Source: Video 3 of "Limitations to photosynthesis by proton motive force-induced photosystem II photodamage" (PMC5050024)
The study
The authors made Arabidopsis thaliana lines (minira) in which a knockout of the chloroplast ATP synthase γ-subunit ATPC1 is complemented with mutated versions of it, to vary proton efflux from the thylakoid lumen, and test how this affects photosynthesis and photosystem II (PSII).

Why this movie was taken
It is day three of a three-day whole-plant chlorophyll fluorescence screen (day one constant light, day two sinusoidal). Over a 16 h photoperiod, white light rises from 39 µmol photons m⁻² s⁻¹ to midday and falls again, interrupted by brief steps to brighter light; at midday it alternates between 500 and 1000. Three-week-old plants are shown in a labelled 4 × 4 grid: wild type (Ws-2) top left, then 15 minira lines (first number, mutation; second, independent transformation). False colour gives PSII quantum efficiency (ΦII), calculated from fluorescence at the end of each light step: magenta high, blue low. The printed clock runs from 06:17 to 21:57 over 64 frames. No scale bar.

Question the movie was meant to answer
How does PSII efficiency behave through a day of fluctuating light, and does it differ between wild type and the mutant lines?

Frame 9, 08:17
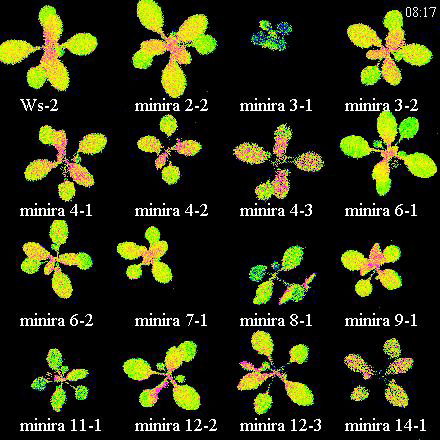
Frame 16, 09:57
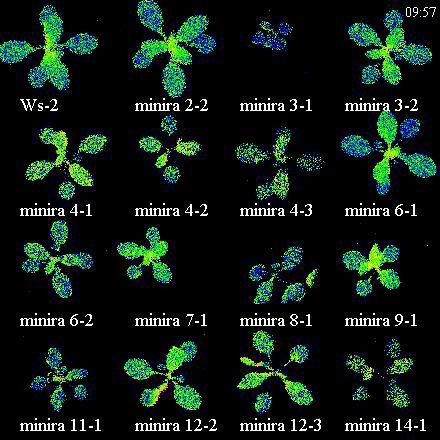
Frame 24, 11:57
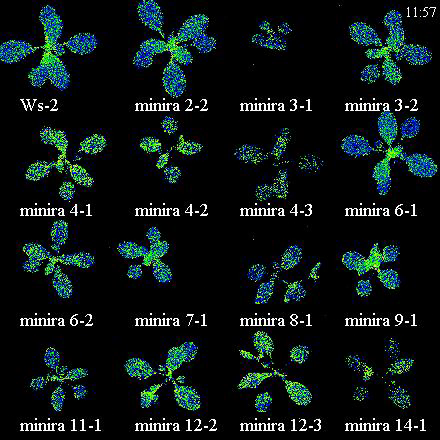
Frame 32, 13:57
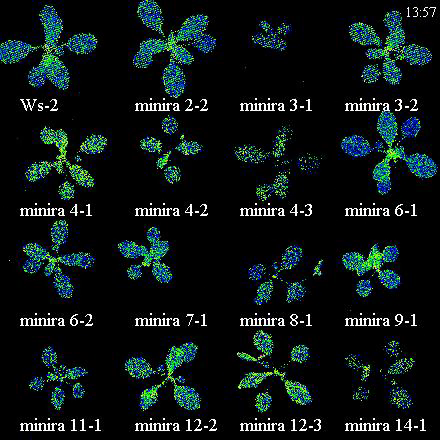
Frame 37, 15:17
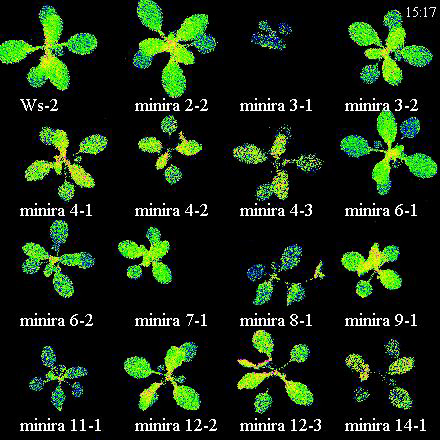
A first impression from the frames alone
The sensitive lines reverse the wild-type loop: an evening deficit that dim light does not clear and qI does not fully explain. Seen: at 06:27 and 06:57 these blades have higher ΦII than at the mirrored 21:57 and 21:27, while wild type shows the opposite. 11-1 true leaves start near wild type and end far below. From companion recordings cited in the notes, qE is almost gone by then and qI in true leaves of 8-1 and 11-1 is near wild type. Inference: centres stay closed in dim evening light although they were open in dim dawn light, so electron drainage is slowed late in the day. Candidates are lingering control at cytochrome b6f, a PSI or acceptor-side limit, or ATP synthase that is less active in the evening. If the two earlier days did the same, the near-normal dawn means the night resets it, which argues against long-lived PSI damage.

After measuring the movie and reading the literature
Some ATP-synthase mutants use light worse at dusk
In 7 of 15 plants with altered chloroplast ATP synthase, dim light was used less efficiently at dusk than at dawn after a bright day; normal plants hardly changed rather than doing the reverse, and in the worst line the paper's own graphs show protective quenching still switched on at dusk.

Missing first: nothing here measures electron flow past PSII at dusk, so the cause is untested, and I read replicate plots for only 3 of 15 mutant lines before the call limit.

Does a slow chloroplast ATP synthase leave plants worse off at dusk than at dawn? I paired frames of the day-three movie by the published light table. In 7 of 15 mutant plants, one per line, PSII efficiency is clearly lower at dusk than at dawn at both 39 and 78 µmol photons. In 11-1 all three true leaves show it, in 8-1 two of three clearly, in 6-2 three of three weakly. It recurs in the same plants on day two and is absent from 11-1 and 8-1 under constant 100 µmol light.

Much of the wording fails. Wild type does not do the opposite at these frames; it is flat, with a small reverse only in brighter light. Lines 6-1, 7-1, 12-2 and 14-1 match or exceed 6-2, while 3-1, the severest mutant, is nearly flat. The 6-2 replicate means lie on wild type at dusk.

The first reader took qE to be nearly gone by dusk. For 11-1 the paper's replicate plot says otherwise: 0.90 at dawn and 1.42 at dusk at 80 µmol, against about 0.55 in wild type. The qE and qI movies mislead for this plant because its leaves move: overlap with the dawn outline is about 0.45, against 0.90 in wild type.

Quenching is not the whole story. Putting digitised LEF, qE and qI into a lake model, I infer that quenching gives 30-46% of the total 11-1 loss and closed centres the rest. Wild type also closes somewhat. Compared with it, the 11-1 excess is mostly quenching at 39-80 µmol but mostly closure at 123 and 161 µmol, where the difference exceeds my reading error. 8-1 shows no such excess. The reader's guess of closed centres therefore stays open in one line; the step that would cause it is unknown, and replicate scatter is not in my errors.

The night does not clearly reset the plants: the 11-1 index is 0.10 at day-two dawn, 0.31 at dusk and 0.20 at day-three dawn, though after 28 and 18 min of light.

The source plots the 11-1 and 8-1 shortfall without comment in the passages I read. Nearest elsewhere, Vanilla loses PSII yield in the afternoon with higher ΔpH and slower ATP synthase, and an ATPC1 mutant loses low-light efficiency after high light. This is a new case of a known kind.

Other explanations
(a) Mutant-specific closed centres (b6f control, PSI acceptor limit, less active evening ATP synthase), the first reader's view. Not excluded. For: 1 of 2 lines computed (11-1) shows extra closure over wild type beyond reading error at 123 and 161 µmol. Against: 8-1 does not (0.82 ± 0.06 against 0.85 ± 0.06 at 78; 0.89 ± 0.03 against 0.94 ± 0.04 at 161); replicate s.d. is not in these errors; the model uses digitised means. About 30% as main cause in 11-1; which step is untested.
(b) Lower sink demand late in a bright day in every genotype. For: wild-type means fall too (computed qL ratio 0.82-0.85 at 39-80 µmol). Against: the Ws-2 movie plant barely changes. About 30% as a contributor.
(c) Slowly relaxing photoinhibition. For: 11-1 day-three dawn (0.20) is worse than day-two dawn (0.10). Against: that reading follows 18 min of light, not 28; plotted qI at dusk is close to dawn (11-1 0.31 and 0.27 at 78). About 20% as a contributor.
(d) Leaf movement. Unlikely to fake ΦII, taken within about a second, but it damages the per-leaf qE/qI movies: overlap with the dawn outline is 0.44-0.46 (11-1) and 0.65-0.67 (8-1) against 0.90 (Ws-2). About 10% for ΦII.
(e) Colour scaling: u is not linear in ΦII and is compressed at the magenta end, so sizes are approximate; signs for 11-1 and 8-1 agree with plotted LEF.
(f) Individual-plant effect, as one plant per line is shown: likely for 6-2, where means show nothing readable.

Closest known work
PMC5050024 (source, opened): same experiment; plots the 11-1 and 8-1 dusk shortfall; no dawn/dusk comparison found in the passages read.
PMC9139848 (opened, passages; nearest outside): Vanilla has lower PSI and PSII yield, higher NPQ and ΔpH and lower gH+ in the afternoon. Same logic; different species and cause (CAM CO2 limitation), with direct ECS and P700 data.
PMC5413553 (opened, passages): Arabidopsis ATPC1 mutant cfq, faster efflux; ΦII lost in low light after high light is attributed to steps downstream rather than PSII photoinhibition. Opposite gH+ change, 4 h protocol.
PMC4950474 (not opened; opening only): diurnal PSI/PSII changes in tropical trees.
Left as new: only the dawn/dusk comparison at matched light in slow-efflux plants, and the possible extra closure in 11-1. Cruz et al. 2016 was not returned by search and is unchecked.

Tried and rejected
Wild type reversing at the cited frames: rejected. 'qE almost gone at dusk': rejected for 11-1 by plotted means. Full overnight reset: not supported; 11-1 rosette at 39 µmol goes 0.10, 0.31, 0.20 (day-two dawn, dusk, day-three dawn), with a timing confound. Restriction to 8-1, 11-1, 6-2: rejected, 7 of 15 plants. Severity following gH+: rejected as a simple rule (3-1 nearly flat; 6-1, 7-1 clear). Per-leaf qE/qI from movies for 11-1: rejected as misregistered. My first draft called the extra 11-1 closure near reading error; that holds at 39-80 µmol but not at 123-161, so I lowered the qE account from 70% to 50%.

